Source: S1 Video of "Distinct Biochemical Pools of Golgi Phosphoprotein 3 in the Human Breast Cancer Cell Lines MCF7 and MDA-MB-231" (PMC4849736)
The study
The authors compare biochemical and cellular properties of GOLPH3, a peripheral membrane protein of the Golgi that also has a cytosolic pool and is considered an oncoprotein, in two breast cancer cell lines (MCF7 and MDA-MB-231) and one non-tumorigenic breast line (MCF 10A).

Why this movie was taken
It is the MCF 10A part of a live-imaging comparison of the three lines. A cell transiently expressing GOLPH3 tagged with GFP, with no drug treatment described, was filmed at 37°C by fluorescence microscopy with a 63x oil objective, 14–18 h after transfection. The signal is greyscale; brighter means more GFP-GOLPH3. The bright central structure is the Golgi, where the paper localises the tagged protein. Two panels: the right shows a wider field with the clock; the left appears to be an enlargement of the Golgi area in the same recording. The printed clock (min:s) runs from 00:00 to 02:10 over 238 frames, about 0.55 s apart if evenly spaced. Scale bar 10 µm, printed beneath the right panel.

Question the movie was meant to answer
How does GFP-GOLPH3 behave over time in a live MCF 10A cell, at the Golgi and in the rest of the cell?

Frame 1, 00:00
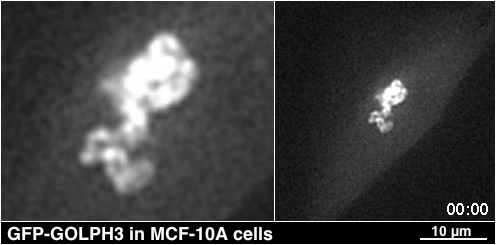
GOLPH3 is a peripheral protein with no membrane-spanning anchor, so the cell can divide it between Golgi membranes and the cytosol. From other work, it docks on the trans-Golgi by binding the lipid PI4P, links the membrane to the motor MYO18A and actin, which is thought to help pull out tubules and vesicles for export (PMC4595774), and helps retain glycosylation enzymes by engaging COPI (PMC8421267). Bound molecules exchange with a large cytosolic pool (PMC7425898), and some may leave on carriers. Filming at about two frames per second should reveal whether this non-tumorigenic cell's Golgi remodels and sends out GOLPH3-bearing carriers; steady exchange would be invisible without bleaching.

At the start, most of the concentrated GFP-GOLPH3 sits on one compact Golgi about 8 µm long. A large, dense lobe joins a smaller, looped one through a narrow neck, as expected of a ribbon of linked stacks, although light microscopy cannot prove that the membranes are continuous. The dim, even haze that fills the elongated cell body fits the cytosolic pool. A faint spur on the flank of the large lobe could be an emerging tubule or an out-of-focus cisterna. No separate carrier is clear in the cytoplasm yet, and signal saturation hides detail inside the large lobe.

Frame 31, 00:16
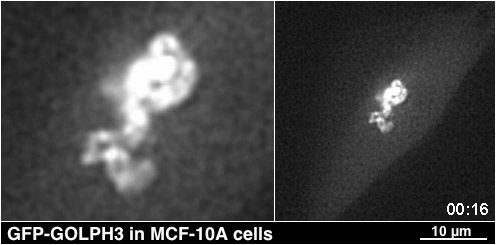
The Golgi holds its overall architecture for these 16 s while the membranes of its smaller lobe shift slightly. Both lobes and the neck keep their places, but the small lobe's loop becomes more angular and its far end gains a shallow notch. Movements this small probably reflect cisternae flexing or sliding under motor and cytoskeletal forces, although tilting through the focal plane would look much the same.

The spur on the large lobe softens but neither lengthens nor detaches. In the study's companion recording of an MCF7 cell, a GOLPH3 tubule reaches several micrometres from the Golgi and can stay attached for tens of seconds. The spur's persistence alone therefore does not rule out a tubule, but its failure to extend favours an out-of-focus cisterna.

No distinct GFP-GOLPH3 carrier can be followed away from the Golgi, and the cytosolic haze shows no clear change. The protein's distribution therefore looks steady, which still allows rapid exchange of individual molecules between membrane and cytosol, as well as carriers too dim to detect.

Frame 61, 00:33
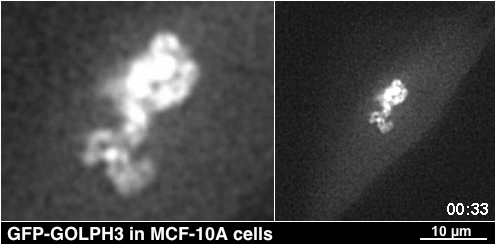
The Golgi keeps the same layout for another 17 s, so this cell's ribbon is stable on this timescale, with only local, submicrometre changes in its membranes. In the small lobe, the loop becomes rounder again and the notch at the far end deepens, leaving two blunt arms. Flexing or sliding cisternae could do this, though a slight focus change is not excluded.

The gaps inside the large lobe stand out a little more, including one near its outer rim. Slight bleaching could be lifting the saturation that hid them. Net release of GFP-GOLPH3 is less well supported, because the cytosolic haze does not visibly rise, though a small release would be diluted across the cell.

The spur has now lasted 33 s without extending or detaching, further favouring an out-of-focus cisterna over an export tubule. I can still follow no carrier leaving, so any export here involves carriers too small, dim or GOLPH3-poor to detect.

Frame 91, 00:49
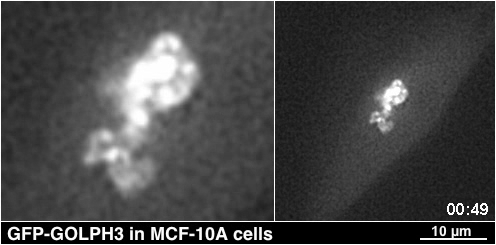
The Golgi keeps its two-lobed ribbon while GFP-GOLPH3-bearing membranes shift slightly within it. In the large lobe, the central gap varies from one frame to the next; it looks nearly filled at 00:49, but this is a brief flicker rather than a progressive closure, so it gives little support for cisternae moving into the space. The saturated core shrinks and separate bright domains stand out along the outer rim. Fine detail across both lobes softens gradually over these 16 s, so a slow focus drift, perhaps with bleaching, explains much of this.

The neck's lower segment, next to the small lobe, dims slightly while the bead above it stays bright. GOLPH3-rich membrane may be moving out of focus there, but the lobes do not separate, so this is not evidence of ribbon scission. The small lobe's far-end notch becomes shallower again, suggesting reversible flexing, or focus, rather than progressive splitting.

The spur persists, fainter, without detaching. I can follow no carrier leaving, and the cytosolic haze does not clearly rise, so net release of GOLPH3 remains unsupported.

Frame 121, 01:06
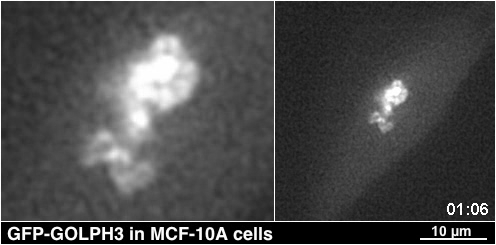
The Golgi ribbon stays anchored in place for another 17 s, and nothing in its layout changes. The main change is optical: fine detail in both lobes softens by roughly a quarter, slowly at first and faster after about 01:00. The large lobe's rim domains blur together, its central gap grows shallower, and the bright junction in the small lobe dims. Because both lobes soften together, a focus drift explains this better than GOLPH3 detaching from membranes.

The neck's lower segment remains dim, with small flickers that I cannot tell from noise, so it shows neither thinning nor membrane sliding along the neck. The notch in the small lobe's far end also varies from frame to frame; flexing is possible, but progressive splitting is not supported.

The spur grows fainter but remains in place. No carrier can be followed leaving, and the Golgi and cytosolic signals stay in nearly constant proportion, so the Golgi–cytosol distribution still looks steady.

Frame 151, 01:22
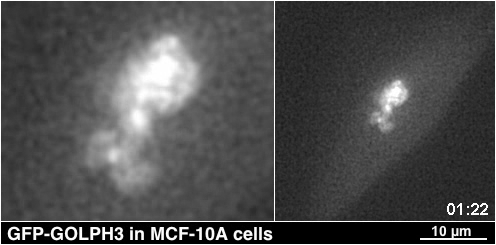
The Golgi keeps its two lobes and neck in place, and GFP-GOLPH3 stays concentrated on it. The main change is gradual: fine structure in the small lobe softens further from about 01:14, until its loop and far-end notch are barely resolved, while its bright junction persists but dims. In the large lobe, the saturated core retreats from the flank nearest the spur, leaving a dimmer, diffuse shoulder; by about 01:20 the core is a compact oval.

Continued focus drift probably explains much of this, perhaps with some bleaching. The neck bead stays compact, though it dims a little, so parts of the ribbon may lie at different depths. Wholesale release of GOLPH3 is unlikely, because the Golgi and cytosolic signals keep nearly the same proportion and the haze does not clearly rise.

A dim bridge remains between the bead and the small lobe, which fits a connected ribbon but cannot prove it. The spur now merges into the diffuse flank rather than visibly breaking away, and no carrier can be followed outward.

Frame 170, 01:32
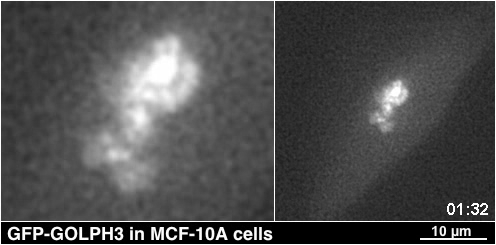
The Golgi ribbon keeps its layout for these 10 s, and no membrane rearrangement can be established. The large lobe's saturated core stays the compact oval it had already become by about 01:20, with an arc of outer rim beyond a dimmer gap whose clarity varies. Both lobes remain strongly blurred, so the oval is probably just the brightest, thickest part of the lobe still reaching saturation while out-of-focus cisternae fade around it. Sliding or folding of cisternae is not needed to explain it.

The neck bead flickers in shape and ends less compact, with a faint tail toward the small lobe. This could be membrane flexing at the connection or blur; the tail does not detach, so it is not evidence of a carrier.

The flank by the former spur remains diffuse. I can follow no carrier outward, and the cytosolic haze does not clearly change, so net loss of GOLPH3 from the Golgi remains unsupported.

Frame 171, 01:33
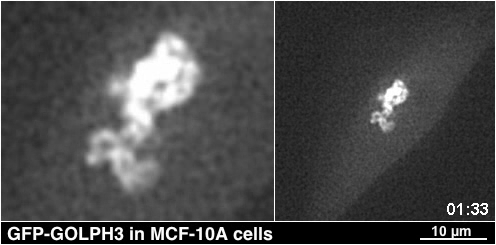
The Golgi ribbon itself probably barely changed in this second. Both lobes, the neck and the cell's edge sharpen together between consecutive frames, so refocusing explains the jump far better than sudden membrane remodelling or GOLPH3 recruitment.

The restored view shows that the ribbon kept its architecture while blurred. The small lobe again has its loop and blunt arms, the neck forms a nearly continuous path toward it, and dark gaps reappear inside the large lobe. GFP-GOLPH3 therefore stayed on these membranes: the broad saturated core returns, which argues against substantial release or bleaching as the cause of its earlier shrinkage. The new focal plane need not match the one at 00:00, because the small lobe's junction no longer stands out as a bright spot.

The former spur reappears as a small knob beside the large lobe, faintly joined to it. Its return at nearly the same place after 93 s fits a lasting side cisterna better than an export tubule, though the blur hid it for part of that time. I see no separate carrier, even in this sharper view.

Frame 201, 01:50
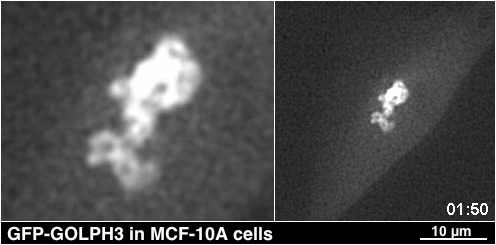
The Golgi ribbon stays anchored and GFP-GOLPH3 stays concentrated on it. The clearest change is at the side knob, which sharpens into a compact bead, under 1 µm across, within about half a second of 01:33. It then keeps its place and nearly constant brightness beside the large lobe until 01:50. Because it sharpens right at the refocus, it is most simply a rounded side cisterna or bulge coming into focus; GOLPH3-bearing membrane gathering there is possible but not needed. A faint link to the lobe persists, and the bead neither moves off nor extends. A carrier about to leave cannot be excluded, but about 17 s without departure gives that little support.

Inside the large lobe, the central gap persists, so it is probably a real space between cisternae. A dimmer pocket near the neck and the gaps along the outer rim vary in shape, consistent with small membrane movements. The small lobe keeps its loop while its far end softens slightly. No carrier can be followed outward, and the cytosolic haze does not clearly change.

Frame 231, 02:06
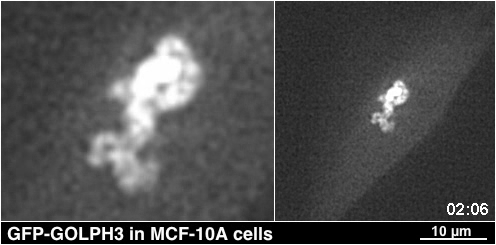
The Golgi ribbon stays anchored with GFP-GOLPH3 concentrated on it, and its small side bulge now loses definition. The bead beside the large lobe stays compact and bright until about 01:55, then turns dimmer and more diffuse by 02:01, keeping its place and its faint link to the lobe. No spot moves off as it fades, so the membrane probably flattened or slipped out of focus. This weakens the idea that a carrier was about to leave: the bead looks more like a side cisterna that changes shape or depth.

Inside the large lobe, the saturated core retreats slightly and the gaps between it and the outer rim become clearer. Slight bleaching or small cisternal movements could do this. The central gap persists, supporting a real space between membranes. The lower neck flexes and still reaches toward the small lobe by a dim bridge, with no sign of scission.

The cytosolic haze does not clearly rise, so net release of GOLPH3 remains unsupported.

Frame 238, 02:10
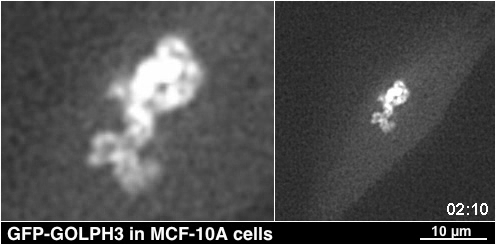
The Golgi does not visibly change over these last 4 s. GFP-GOLPH3 stays on both lobes, the neck and the side bulge, and the central gap in the large lobe persists. The bulge varies in sharpness from frame to frame but keeps its place and its faint link to the lobe, so its earlier loss of definition was not the start of a departure. A lasting side cisterna remains its likeliest identity.

Over the whole 130 s, this MCF 10A cell keeps a compact, anchored ribbon whose membranes shift only locally. GOLPH3 holds a steady balance between a concentrated Golgi pool and a dim cytosolic one, with no carrier I could follow outward. Continuous binding and release of individual molecules probably underlies that balance, but this movie cannot measure it. Small or dim carriers could also have been missed, so the absence of visible ones does not show that export is inactive.

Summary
From other work, GOLPH3 binds PI4P on trans-Golgi membranes, links them to MYO18A and actin (PMC4595774), and exchanges with a cytosolic pool (PMC7425898). In this cell, GFP-GOLPH3 stays concentrated on one Golgi, two lobes joined by a neck, about 8 µm long. A dim haze fills the cell body.

The ribbon keeps its architecture for 130 s. Early on, parts of the small lobe shift by less than a micrometre, perhaps by flexing. Fine detail then softens gradually, faster after about 01:00, and is largely lost by 01:22; the dimming, blurring and shrinking core over this period are mostly defocus. Refocusing at 01:33 restores both lobes, the neck and the central gap of the large lobe. The spur on its flank then appears as a compact bead within half a second, so focus, rather than new membrane, probably explains the change. The bead dims after about 01:55 while the rest stays sharp, so it may have flattened or changed depth; it remains attached at 02:10. Neither scission nor a departing carrier is visible.

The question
The movie answers partly. At the Golgi, GFP-GOLPH3 marks a stable structure; 00:00, 01:50 and 02:10 show this best, while 01:22 is too blurred to judge shape. Golgi and cytosolic signals, each measured above its local background, fade together by about 17–18%, so their ratio stays nearly constant and net release is not supported. Because background outside the cell brightens steadily, display scaling probably changed, and the Golgi core is saturated; absolute amounts and modest release remain uncertain.

Elsewhere, GFP-GOLPH3 forms a diffuse haze with no moving carrier. Averaging many frames also brings out two faint spots, 12–17 µm from the Golgi, that hardly move throughout; their identity is unknown. In the companion recordings, an MCF7 cell shows many moving GOLPH3 structures and long tubules, and an MDA-MB-231 cell shows a few moving ones. A search that finds these finds none here, although added test spots were missed unless their peak reached roughly two-thirds of the cytosolic signal. Exchange rates and weak export remain unknown, and one cell per line cannot show what is typical.

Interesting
1. *A side bulge recurs in place over 130 s.* It appears as a spur at 00:00, a bead at 01:50 and an attached knob at 02:10, though blur hides it around 01:14–01:32. A side cisterna is moderately likely; a stalled export site is possible. Fast 3D imaging with cisternal and cargo markers, followed by correlative electron microscopy, could distinguish them.

2. *GOLPH3 carriers are not seen here, yet another MCF 10A cell in this study, expressing GFP-Rab6A, shows many small spots and short tubules.* MCF 10A carriers may bear little GOLPH3, but a dimmer, noisier recording could also hide them; confidence is low to moderate. Imaging both proteins, in separate colours, in the same cells of all three lines would test this.

3. *No nuclear outline stands out in the haze.* Some GFP-GOLPH3 might enter the nucleus, but out-of-focus cytosolic light could hide a darker nucleus, so confidence is low. Confocal sections with a DNA stain, plus staining of endogenous GOLPH3, would settle it.

